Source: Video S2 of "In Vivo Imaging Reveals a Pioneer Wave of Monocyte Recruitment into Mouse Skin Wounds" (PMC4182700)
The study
The authors make a 4-mm full-thickness excisional wound on the scalp of anaesthetised mice and image the deep skin layers over the skull by two-photon microscopy during the first hours, to study the recruitment and migration of monocytes.

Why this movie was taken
It looks at monocytes in the vicinity of the vasculature. The mouse is MacBlue×Cx3cr1gfp/+, in which most blood monocytes express both ECFP and GFP; a small proportion of neutrophils is weakly ECFP-positive. Cyan: ECFP+ monocytes. Blue: second harmonic signal from bone and collagen matrix. Red: 2 MDa rhodamine-dextran, injected before imaging to label the blood vessels and reveal any leakage (pale red). White areas are not explained in the caption. Single panel; the printed clock (h:mm:ss) runs from 0:00:00 to 0:19:29. The methods give one stack every 30 s, five planes 3 µm apart. Scale bar 30 µm. The time after wounding is not stated for this movie.

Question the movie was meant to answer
How do monocytes behave around the blood vessels of the wound, and if they enter the tissue, where and in what manner?

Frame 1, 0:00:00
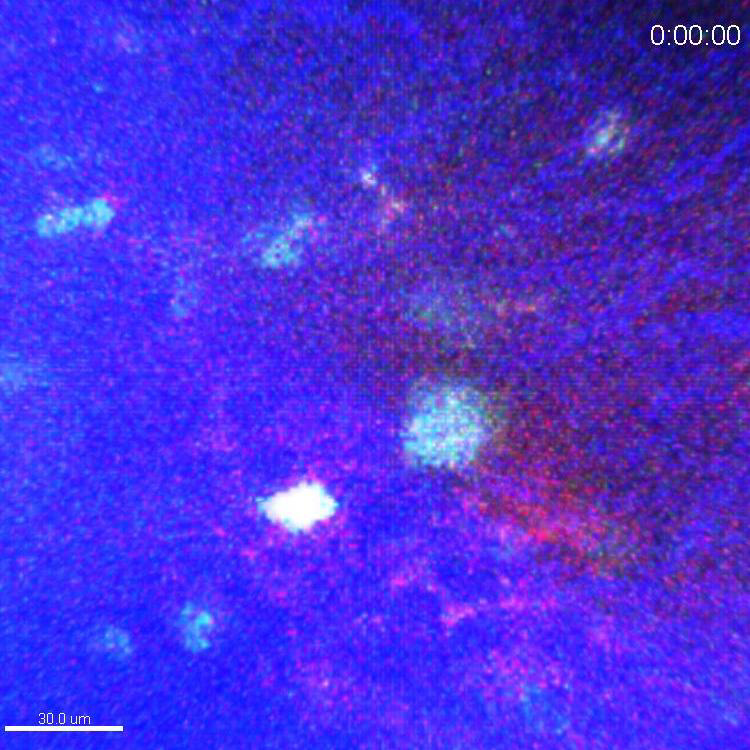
Monocytes normally circulate in the blood and enter damaged skin by slowing on activated endothelium, crossing the vessel wall and crawling through collagen. Excising the scalp skin injures vessels and releases inflammatory signals, so cells could enter by regulated crossing or be carried out with blood where a vessel is broken. The movie can separate these routes: ECFP reports mainly monocytes (plus a few weakly positive neutrophils), second harmonic signal shows the collagen and bone, and 2 MDa dextran, too large to cross intact endothelium readily, shows plasma and where it escapes.

At the start, several ECFP+ cells are already scattered among the matrix, some rounded, others elongated, as a crawling cell might be, though one still frame cannot show movement. The dextran forms a diffuse patch and faint streaks rather than a sharply walled lumen, which suggests plasma has already leaked, although a vessel slightly out of focus could look similar. Beside the patch sits a rounded ECFP+ body about 20 µm across, large for one monocyte; it may be a cluster, a spread cell or a macrophage. The very bright body nearby, saturated across channels, is probably autofluorescent material or a highly labelled cell. Whether any cell lies inside a vessel cannot yet be decided.

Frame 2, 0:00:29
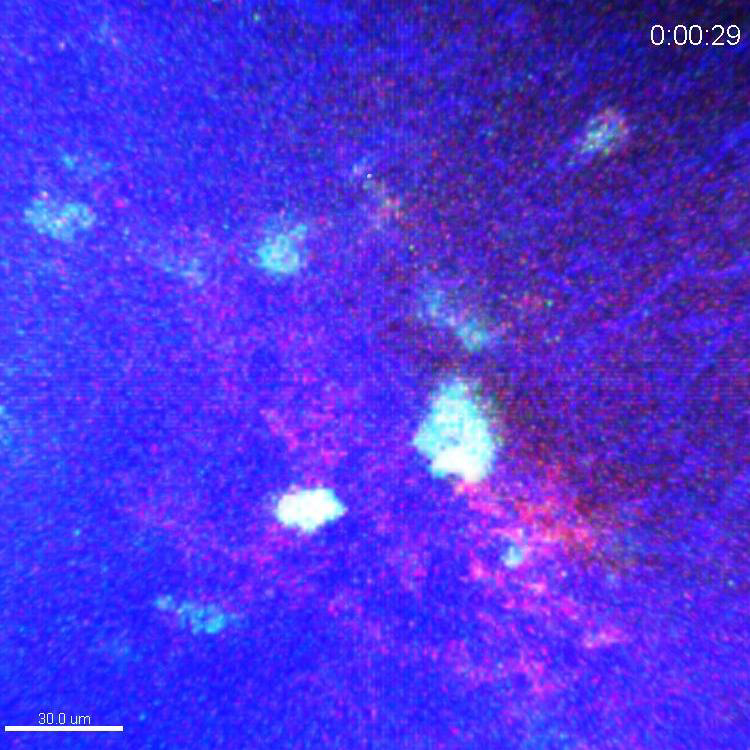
The ECFP+ cells are already changing shape within half a minute, which fits living leukocytes crawling through matrix rather than cells fixed in place. The elongated cell at the far left becomes more compact and shifts about 4 µm opposite to the slight displacement of the saturated body, so tissue drift alone does not explain it. Another cell rounds up, and a lower one now looks stretched.

Beside the dextran patch, the large ECFP+ body brightens and becomes angular, with a saturated edge facing the dextran. Reporter synthesis cannot act this fast, so cells have probably joined or packed there, or the body has moved into focus; newly sharp collagen fibres nearby favour some focal shift. This also makes labelled cells a likelier source of the other saturated body than I suggested.

Dextran looks patchier and more widespread, consistent with leakage but subject to the same focus caveat. A small ECFP+ spot appears within it, but its route of entry is unresolved.

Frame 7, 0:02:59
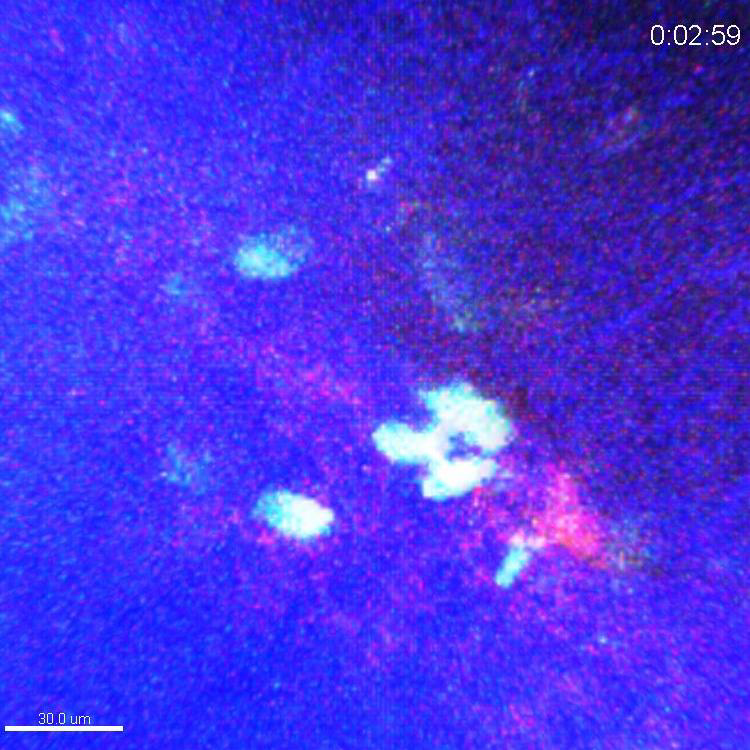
The large ECFP+ body is opening into a group of cells beside the leaky site, and the group is growing. It first shows a central gap, then an arm extends away from the dextran, and at least three lobes, each roughly 10 by 15–20 µm, now surround the gap. Its projected area rises by about 60% over the interval, while the isolated saturated body gains only about 15%, so refocusing alone is a poor explanation; more cells have probably come into the group, or those present have spread by pushing out actin-driven protrusions. A single macrophage is now less likely. The lobes still touch and none has left.

The small ECFP+ spot at the dextran has become a rod about 13 µm long, with one end still at the dextran margin. A monocyte squeezing out of the vessel would look like this, but without a visible wall, a cell rising into focus fits too.

Motility differs between cells: the far-left cell travels about 28 µm (roughly 11 µm/min) to the field edge, the lower one wanders the opposite way and fades, while the central cell and the isolated saturated body mostly reshape in place. The saturated body now has an ECFP+ margin and a changing outline, supporting a living cell.

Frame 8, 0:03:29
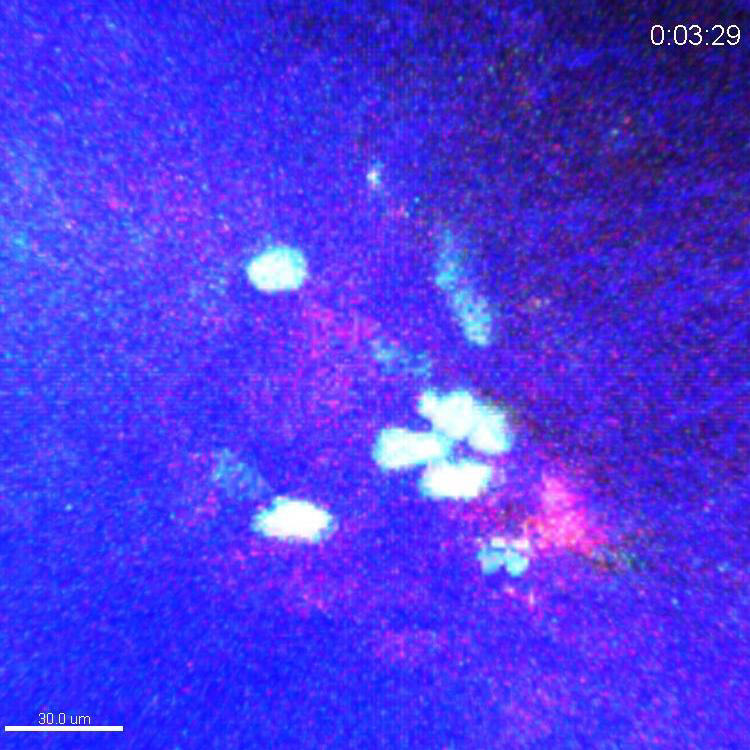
The group beside the leaky site now reads as about four separate cells, each roughly 10 by 15–20 µm. Narrow clefts mark their borders, but the cells stay packed together and none has left. The earlier gap was therefore probably space between neighbouring cells, now partly closed as they reshape.

The rod-shaped cell at the dextran margin pulls in its far end and spreads into lobes about 13 µm across, still touching the dextran. It is probably retracting one protrusion and extending others, so this interval shows probing or reorientation, not departure from the vessel.

Above the group, a faint ECFP+ streak becomes a distinct body about 28 µm long with a waist, either one stretched cell or two in file. The central cell and the group brighten with it, so a focal shift probably contributes, and new arrivals cannot be counted yet. As the central cell brightens it also saturates to white, which favours strong labelling over autofluorescence for the saturated cells.

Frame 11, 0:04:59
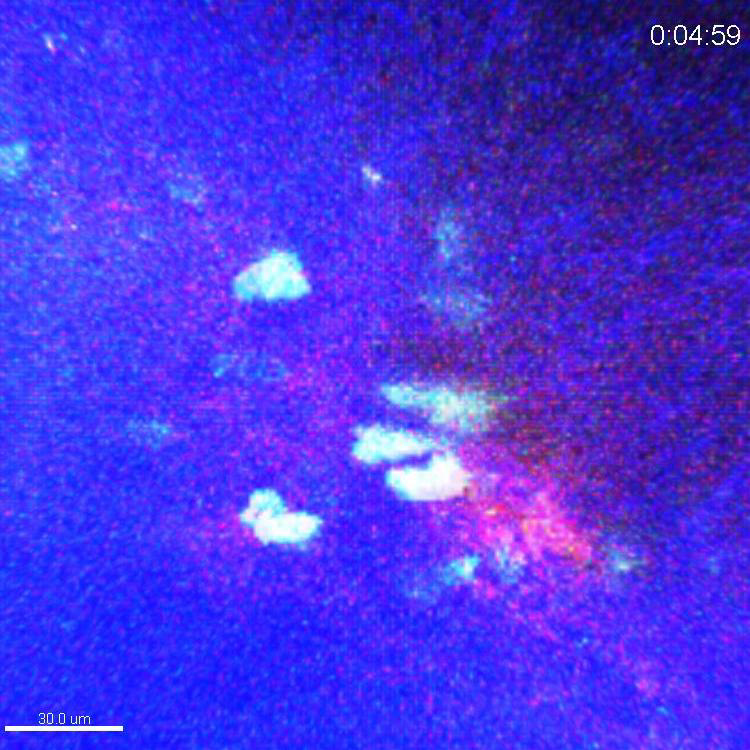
The ECFP+ cells beside the leaky site are starting to move off, after the group reaches its largest extent at 0:04:29. The group's lowest cell shifts about 7 µm away from the dextran and its neighbour about 4 µm, while a small bright spot elsewhere stays put, arguing against simple drift. The upper pair splits into two lobes, then dims, partly through defocus.

Dextran widens from a compact patch into a band about 35–40 µm long that reaches the lowest cell by 0:03:59 and stays. This only regains the extent it had in the first 90 s, so it shows plasma held in the tissue here rather than a leak that is clearly growing.

The lobed cell at the dextran margin now moves about 10 µm outward, leaving a faint ECFP+ trace behind; its earlier probing has become departure, though its origin inside the vessel remains unproven. It leaves from the side of the patch, away from the packed group. Another ECFP+ spot appears at the leak's far end and stays there.

Two fainter cells crawl away from the group, one at about 16 µm/min. They may be deeper monocytes or weakly ECFP+ neutrophils. The streak above separates into two fading bodies, favouring two cells in file.

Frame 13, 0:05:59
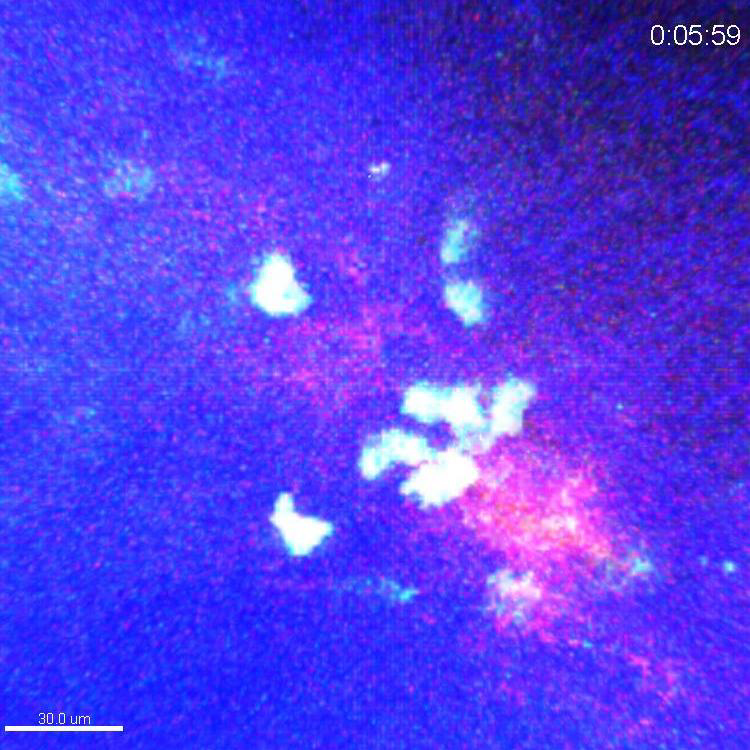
ECFP+ cells remain gathered at the leak, and the upper pair comes back into view as the same two cells. At 0:05:29 the pair is a blurred band; by 0:05:59 it is sharp, and the lobed body at its end lies within about 4 µm of the right-hand lobe seen at 0:04:29. It is therefore probably that member of the pair, drawn out into a narrow end that points at the dextran, and not a new arrival. The lowest cell stretches toward the dextran and stays in contact, so I overstated the group's dispersal.

Dextran brightens and broadens by 0:05:29. Its total is only slightly above that of the first minute, and cells blur and sharpen over the same frames, so a focal shift could explain much of it. The fainter patch between the group and the central cell, present from the start, brightens with it.

The cell that left the lower margin moves about 14 µm farther in 30 s, then thins and fades. The "trace" behind it is better read as a second cell, now brighter and about 13 µm across within the dextran. Two cells near the same spot would fit a shared exit, but no wall or crossing is visible. The isolated saturated cell rounds, then extends a tapered arm.

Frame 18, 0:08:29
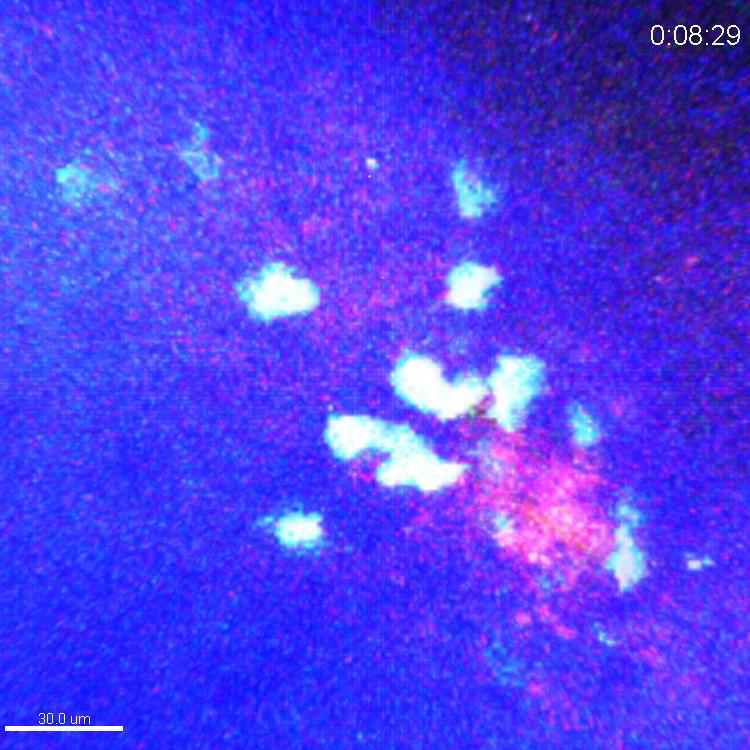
The ECFP+ cells are spreading outward from the leaky site in several directions, as crawling cells would and whole-tissue drift would not. From 0:06:29 a cleft opens through the group and persists, leaving an upper and a lower set. The lower outer cell advances about 8 µm away from the leak and its neighbour about 4 µm, now reaching toward the dextran only with a tip. The upper set's right-hand cell likewise narrows toward the same part of the dextran border. Of the two cells in file, the leader moves about 13 µm outward (roughly 5 µm/min), widening the gap.

At the leak's far end, a faint spot becomes an elongated ECFP+ body about 20 µm long, and a smaller cell appears on the dextran's flank, beyond the upper set, from 0:07:59. These probably add to the perivascular gathering, but no wall crossing is visible.

Dextran peaks near 0:06:29, then falls back within about 90 s to a patch like the one present earlier. So large a tracer should not clear this quickly, so the rise was probably mostly focus and does not show a burst of bleeding. The central and isolated cells only reshape, perhaps probing or adhering to matrix.

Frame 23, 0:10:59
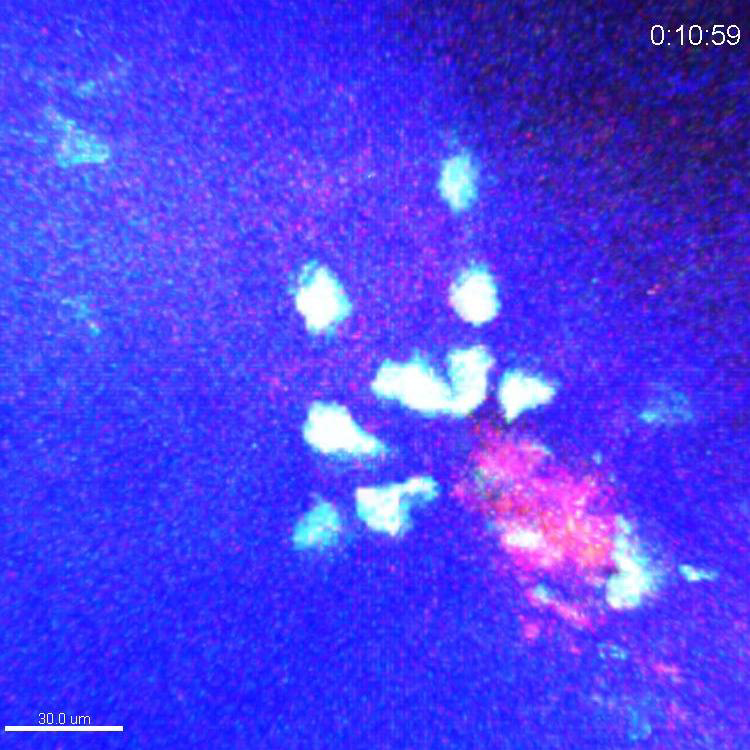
Another monocyte seems to emerge at the tip of the dextran patch while others disperse. Between 0:08:59 and 0:10:59 the upper set's elongated body grows from about 260 to 400 µm² and raises a separate lobe at the end beside the tip. Spreading of one cell would hardly add so much, so a further cell has probably come up there.

In the lower set, the two cells narrow to a bridge and by 0:09:59 have separated; the inner one moves about 10 µm away from the dextran, while the outer one trails a tapered tail toward it, like a crawling leukocyte's rear. The smaller cell first seen on the dextran's flank stretches to about 20 µm and crawls some 20 µm outward before fading, so not all departures use the tip. The central cell goes the other way, moving about 11 µm toward the group. The leading cell of the pair in file has stalled.

An ECFP+ body within the dextran brightens at 0:08:59 and persists, so cells remain at the vessel as others leave. The dextran patch holds steady, as plasma retained in tissue would, whether or not leakage continues.

Two faint distant cells meet and then change shape; one covers roughly 25 µm in a minute, perhaps a weakly ECFP+ neutrophil.

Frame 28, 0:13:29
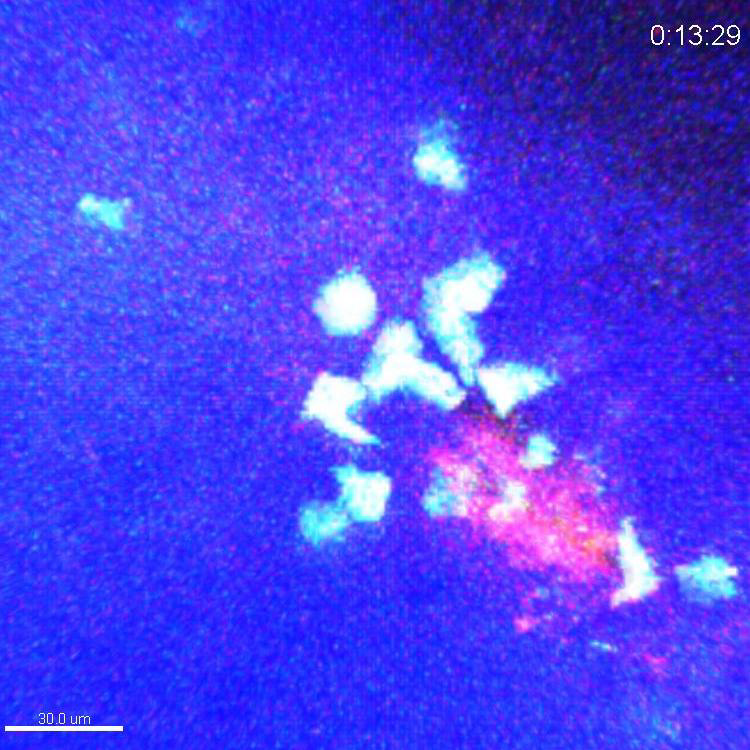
The ECFP+ cells now look as though they leave the vessel at a few restricted points. At the upper set, the newly emerged middle cell elongates from 0:11:59 and reaches the trailing cell of the pair in file. Together they span about 35 µm. This cell and its two neighbours all taper back to the same tip of the dextran patch, where their narrow ends stay while their bodies fan outward. Such anchored rears fit monocytes pulling out through a shared exit, probably a gap in the vessel wall, although tails adhering to matrix there would look similar.

At the leak's far end, the cell lying on the dextran sends material outward by 0:11:29 until it meets the small ECFP+ spot that had stood apart for several minutes. It then narrows and separates by 0:13:29 into an outer body about 15 µm long and a thin crescent on the dextran, probably one cell moving off and one staying.

ECFP+ bodies also appear along both dextran margins, perhaps new arrivals. The leader in file resumes outward travel, about 8 µm. The lower set's outer cell now touches its upper neighbour, while the inner one meets the isolated cell. The central cell drifts about 7 µm closer to the upper set, so cells already in the matrix also converge here.

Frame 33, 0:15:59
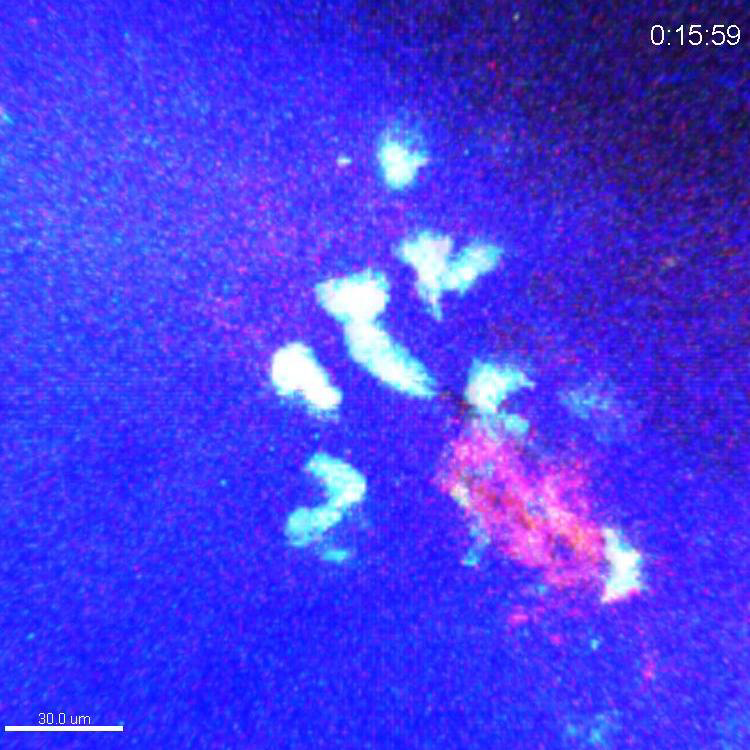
Monocytes keep leaving through the same tip of the dextran patch, and one now appears to travel to that exit from inside the plasma-filled area. An ECFP+ body within the dextran moves about 19 µm toward the tip (roughly 8 µm/min) and by 0:15:59 lies just behind the cell still there. This strengthens the shared-exit idea, although the wall is unseen and the cell could be crawling above or below the vessel.

Ahead of it, the upper cell's tail thins by 0:14:29, then pulls free and shortens. It ends nearly 20 µm from the tip, probably by actomyosin contraction at the rear. Its broad front splits into two lobes, either competing protrusions or two overlapping cells. The neighbouring cell straightens, touches the central cell and draws its rear about 8 µm from the tip.

A smaller cell leaves the dextran margin and fades. At the far end, the outer body exits the field while the crescent stays, so they are separate cells or fragments.

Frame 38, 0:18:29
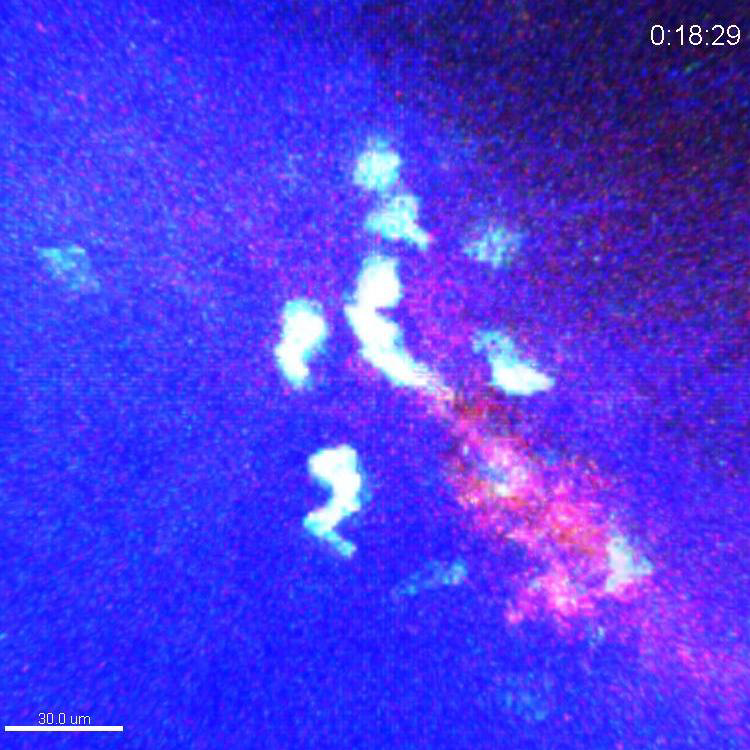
Monocytes are now strung out in a line that leads to the shared exit, but they did not all come through it during the movie. Four or five ECFP+ bodies lie almost end to end from the dextran tip outward, perhaps in the same gap in the matrix. The leader and the central cell were already in the tissue in the first half-minute, and the central cell joined from the side. The two-lobed front splits by 0:16:29, so it was two overlapping cells. One crawls about 13 µm farther out (roughly 5 µm/min) with a tapered rear trailing toward the vessel; the other rounds and fades.

The last cell at the tip shifts about 6 µm outward and clears the dextran. The small body behind it merges with its outline by 0:17:59, and at 0:18:29 a fainter body lies on its outer side, probably a follower that has passed it or a protrusion of the same cell. Another ECFP+ body remains within the dextran. A fainter cell leaves the lower dextran margin, travels about 15 µm and fades.

The spot poor in second harmonic signal at the tip has come and gone since 0:11:59. It fills with dextran at 0:18:29 just as paler dextran brightens beyond both ends of the patch, so seepage and a focal shift both fit. The far-end crescent stays put.

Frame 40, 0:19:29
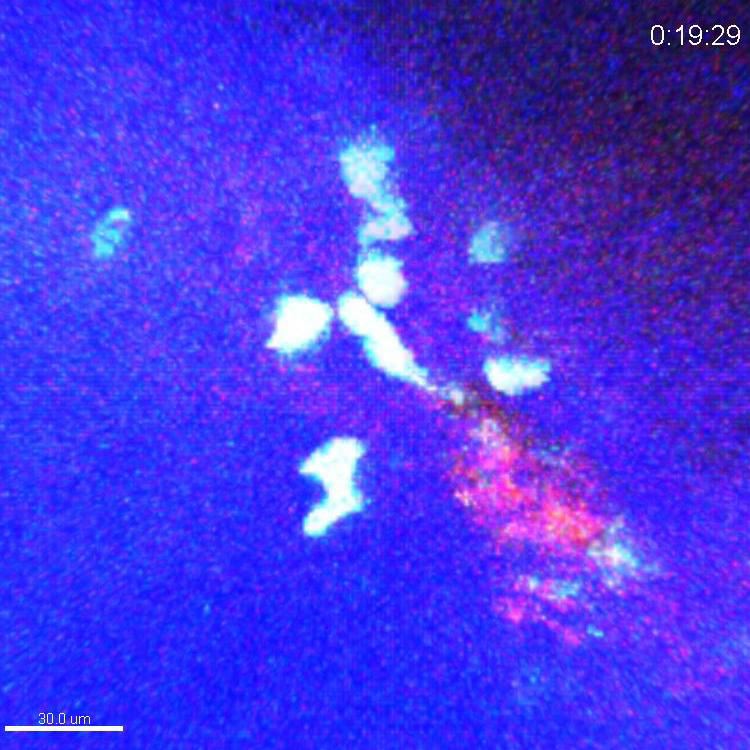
Monocytes are still using the shared exit as the movie ends, with another apparently approaching it. A faint ECFP+ body within the dextran shifts about 10 µm toward the tip in a minute. Just ahead, the elongated cell nearest the tip still trails a thin strand that ends there in a small ECFP+ bead. The bead could be its anchored rear or the next cell's leading protrusion. On the other side of the tip, the fainter of the two bodies pulls about 6 µm clear of its bright neighbour, so they are probably two cells.

Outside, the cells in file barely advance. The lower set's outer cell rounds up and moves about 5 µm until it touches the file. The S-shaped body, where the lower set's inner cell had met the isolated cell, retracts its thin tail, and a faint cell far from the vessel travels about 14 µm, so crawling is not limited to the file.

The tip loses its dextran and the paler spread fades within a minute, faster than so large a tracer should clear, so the brightening at 0:18:29 was probably a focal effect. Over 19 minutes, repeated departures from one spot favour exit at restricted sites in the vessel wall, although the wall and crossing itself were never resolved.

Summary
Monocytes reach damaged skin by leaving the blood, then crawl through collagen using actin protrusions at the front and contraction at the rear. At 0:00:00 an ECFP+ body lies beside a dextran patch, which could be leaked plasma, a blurred vessel or both. By 0:03:29 it reads as about four packed cells, having grown by about 60% since 0:00:29, more than refocusing should give. From 0:04:59 cells begin moving off, and by 0:08:29 a cleft separates an upper set from a lower one. Around 0:10:59 a further cell appears at one tip of the patch. By 0:13:29 several cells fan out from that tip with their rears tapering toward it, while others sit along or within the dextran. Between 0:13:29 and 0:15:59 an ECFP+ body travels through the dextran area toward that tip, and by 0:18:29 a line of cells leads outward from it. At 0:19:29 the nearest cell still trails a strand to the tip. The patch persists without net growth; its brief spread around 0:05:29–0:06:29 was probably mostly focus.

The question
The movie answers partly. ECFP+ cells, mostly monocytes given the reporter, gather around the vessel and move into the surrounding matrix by active crawling: they change shape, travel in different directions and commonly advance at about 5 µm/min. The clearest departures share one tip of the dextran; fainter cells also leave its sides (0:04:59, 0:10:59, 0:15:59, 0:18:29) and far end (0:13:29). The route is best read as a local breach, a small bleed: cells come out in numbers just where a 2 MDa tracer lies pooled without a lumen-like outline. In ordinary diapedesis, by contrast, leukocytes cross without causing plasma leakage (PMC4737874; PMC12579809). Shared exits alone would not decide it, because neutrophils also use hotspots in unbroken venules, three passing one spot within 5 min (PMC6456621). This movie does not resolve the vessel wall or a complete crossing, so the breach is the favoured reading, not a demonstrated one.

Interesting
1. Monocytes form a line leading to the exit (0:18:29–0:19:29), yet its leader and the central cell were in the tissue from the first half-minute, and the central cell moved about 18 µm toward the upper set between 0:08:29 and 0:13:29. The line therefore forms partly by convergence, perhaps along a collagen-poor channel or toward signals from neighbours. The alignment is clear; the cause is a guess. Labelling vessel wall and basement membrane with deeper stacks, and ablating one cell in the line, would help separate these.

2. Cells keep thin rears at the exit while their bodies advance (0:13:29, 0:19:29). Slow release of integrin adhesions, as at the LFA-1-rich rear of extravasating neutrophils (PMC6456621), or squeezing through a tight pore could explain this. I am moderately confident of the tethers, less so that each belongs to a single cell. Mosaic membrane labelling with integrin or myosin inhibition would test it.

3. Some faint ECFP+ cells appear to move much faster, at about 16–25 µm/min (0:04:59, 0:10:59), than the bright cells. They could be weakly labelled neutrophils or deeper monocytes. Confidence is low, because 30 s sampling permits mistaken identities. Ly6G labelling and faster imaging would test this.

